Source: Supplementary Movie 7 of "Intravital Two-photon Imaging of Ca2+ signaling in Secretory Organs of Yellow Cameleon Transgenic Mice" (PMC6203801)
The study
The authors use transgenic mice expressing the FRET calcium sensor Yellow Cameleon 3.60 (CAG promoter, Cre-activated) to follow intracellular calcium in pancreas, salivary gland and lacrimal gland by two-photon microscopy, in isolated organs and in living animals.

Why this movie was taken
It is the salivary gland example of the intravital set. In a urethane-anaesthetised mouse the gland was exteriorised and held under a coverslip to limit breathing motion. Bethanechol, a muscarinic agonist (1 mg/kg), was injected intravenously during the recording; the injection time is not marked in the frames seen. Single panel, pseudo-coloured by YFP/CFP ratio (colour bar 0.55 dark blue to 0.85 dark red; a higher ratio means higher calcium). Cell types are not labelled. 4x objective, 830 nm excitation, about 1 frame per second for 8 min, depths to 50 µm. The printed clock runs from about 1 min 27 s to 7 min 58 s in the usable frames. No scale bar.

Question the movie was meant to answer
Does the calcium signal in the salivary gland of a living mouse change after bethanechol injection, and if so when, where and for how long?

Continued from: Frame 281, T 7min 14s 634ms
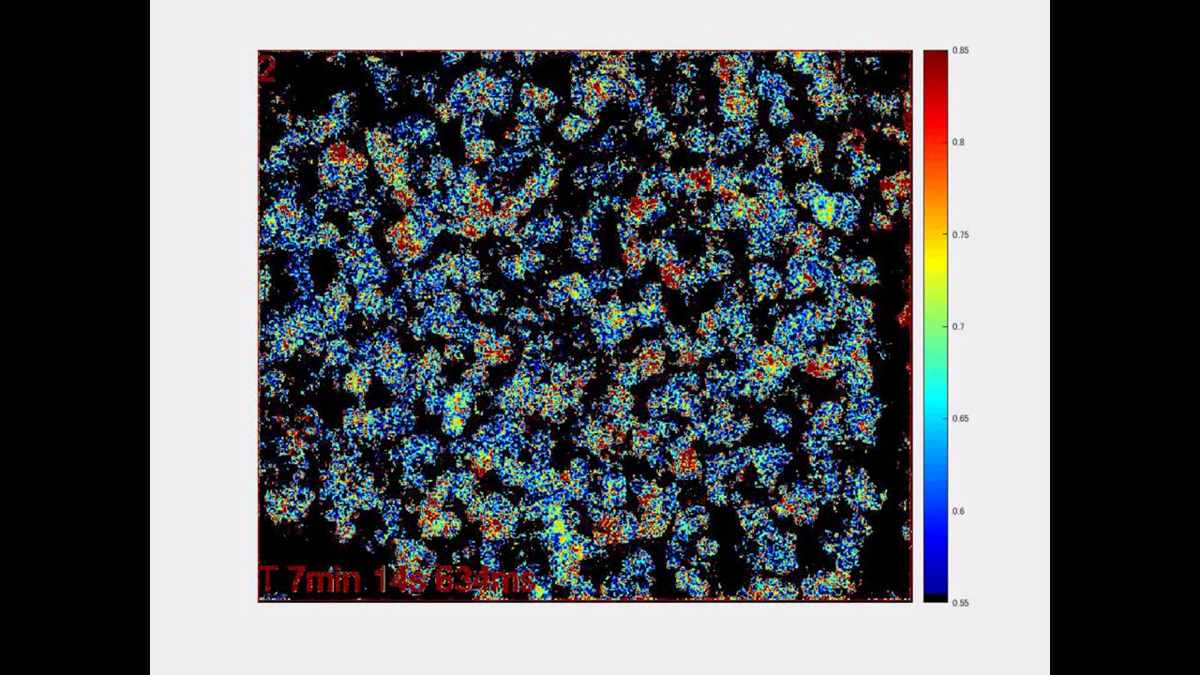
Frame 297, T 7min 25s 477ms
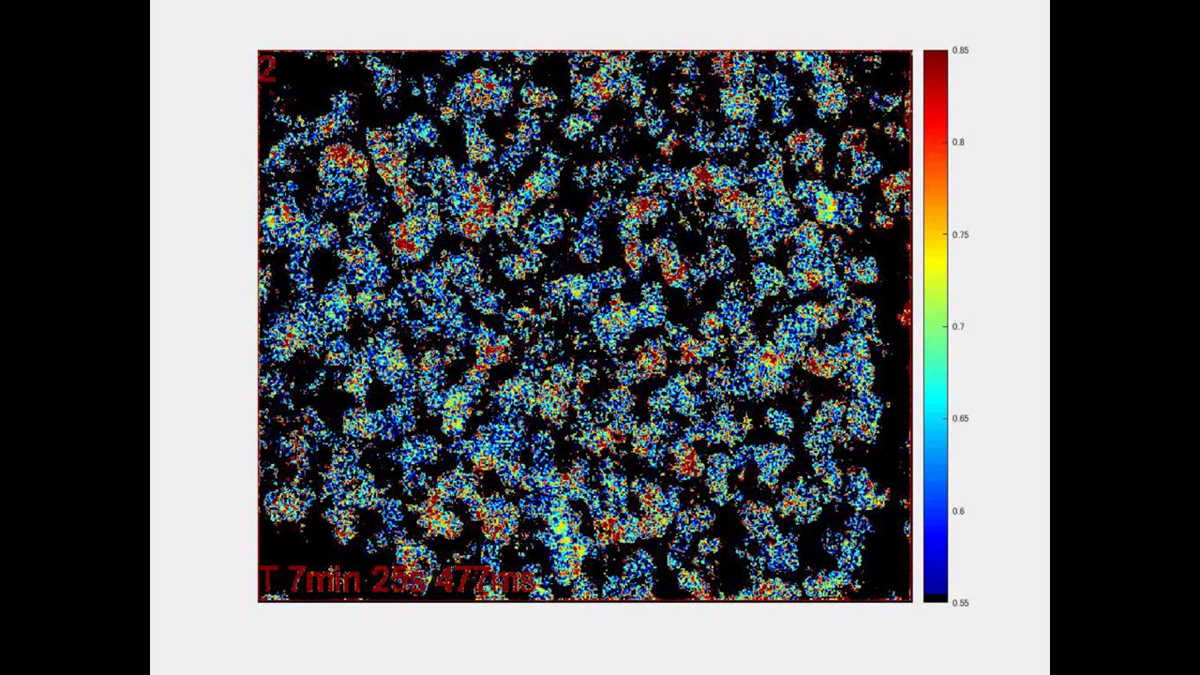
The presumed acini keep easing toward rest at 7 min 25 s, about 163 s after the injection label was first seen. The change in high ratios is small, from just under 15% to about 14.5% of the field above 0.70, but tissue near the lower end of the scale drops out of view in about three quarters of the gland's regions. Both changes run the same way as the fall since the peak, so weakening M3 drive and continued clearance by pumps remain the best explanation. More than a third of the peak rise is still present.

The larger even patch left of centre and the elongated one at lower centre stay near 0.70 and 0.67, within the scatter they have shown throughout, so they neither lead nor resist the decline. The saturated patches along the horseshoe of clusters cannot show a moderate fall. The cluster pattern itself is unchanged from the previous view, so the slow loss of signal is unlikely to come from movement to another slice.

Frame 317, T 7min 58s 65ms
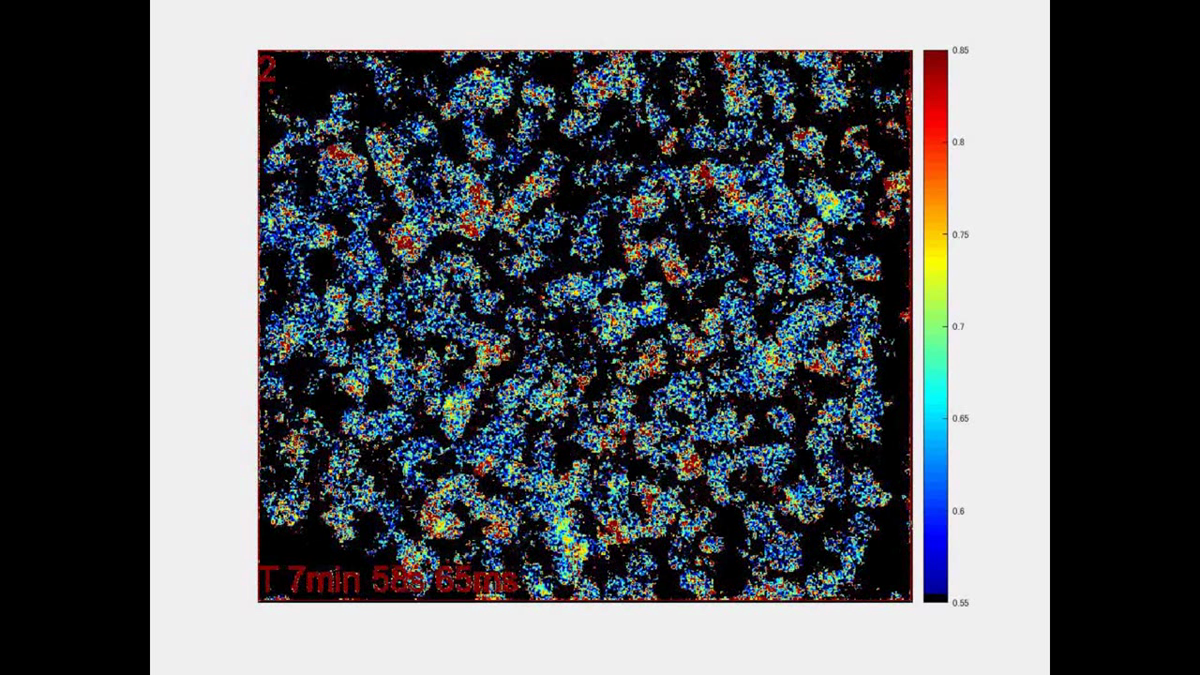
The presumed acini have come much of the way back toward rest by 7 min 58 s, about 196 s after the injection label was first seen. The area above a ratio of 0.70 drops from about 14% of the field at 7 min 36 s to 12% at 7 min 47 s, in most regions of the gland, and stays there in the last view. Pumps clearing calcium as muscarinic drive weakens would fit this. About a quarter of the peak rise remains, so recovery is incomplete. The slow decline seen before the drug, if it continued, would account for part of the fall.

The larger even patch left of centre stays near 0.72, whereas the one near the right edge is back to about 0.73, its pre-drug level, after reaching 0.79. At least those right-hand cells therefore seem to have risen and recovered.

Overall, the movie supports a calcium rise across nearly all clusters, clear 22 s after the label and strongest near 33 s. Half of it is lost about a minute after the peak, and most of it by the end.

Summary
Salivary acini secrete when muscarinic signalling raises calcium. In other work, M3 receptors drive IP3 production, stored calcium is released, and chloride and potassium channels open so that salt and water enter the lumen. Yellow Cameleon reports only the calcium step here; secretion is not visible.

From 1 min 27 s until the "Bet (i.v.)" label, first seen at 4 min 42 s, most presumed acini stayed near 0.58–0.68, while scattered patches held higher ratios. A slow, gland-wide decline ran through this period: the area above a ratio of 0.70 slipped from about 10% to 8% of the field. At 4 min 53 s more tissue became visible toward the lower right, with little change in ratio. By 5 min 4 s the high-ratio area had reached 20% and by 5 min 15 s 25%, with the largest gains toward the right edge of the gland. It then fell to about 17% by 6 min 9 s, held at 16–17% until 6 min 53 s, and fell again to about 12% at 7 min 58 s. An early burst of store release, followed by weakening M3 drive with calcium entry and pumps working against each other, would probably explain this. The gland moved sideways by about one cluster diameter in the same step as the onset.

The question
The movie answers most of this. Calcium very probably rises after bethanechol, becoming clear between 11 and 22 s after the label was first seen and peaking near 33 s. The rise covers nearly all of the gland in view, although cell types and apical or basal location cannot be resolved. It lasts more than three minutes: half is lost about one minute after the peak, and about a quarter remains at the end, so recovery is well advanced but incomplete. The pre-drug decline, perhaps bleaching, may account for part of the fall. The movement at onset probably changed the slice a little, so the size of the first step is uncertain. The later fall is harder to blame on focus, because the cluster pattern stays nearly constant from view to view. A vehicle control is lacking. In the companion pancreas movie, bethanechol gave a much larger rise that was nearly gone by the end, so a widespread, transient response is not peculiar to this gland.

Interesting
First, some patches kept high ratios before and after the drug. Their view-to-view flicker is no more than scatter. They may be cells with high resting calcium, or autofluorescent material. One even patch near the right edge rose from about 0.74 to 0.79 and returned, so it probably contains responsive cells; for the saturated patches the cause is open. Calcium chelation, reporter-negative littermates and cell-type staining could separate these.

Second, separate clusters rose within one 11 s step, which suggests delivery by blood rather than a wave through coupled cells. My confidence is moderate to low, because a fast spread could be missed. Full-rate analysis with a vascular dye, gap-junction block, and atropine or saline controls would test this. The full-rate data could also show oscillations: nerve-driven ones in mouse acini run near one per second (PMC8352588), far too fast for these views.

Third, the gland moved and deformed at the onset, different parts by different amounts, and had not returned to its earlier position at 7 min 58 s. The companion lacrimal movie is also blurred by motion soon after its injection label, so the injection itself, or a general effect of the drug on breathing, vessels or muscle, is a likely cause. Myoepithelial contraction is possible too. The displacement is clear; its cause is a guess. Saline injection, volume imaging, and vessel and myoepithelial labels would help, and would also show how much of the first ratio step comes from depth.

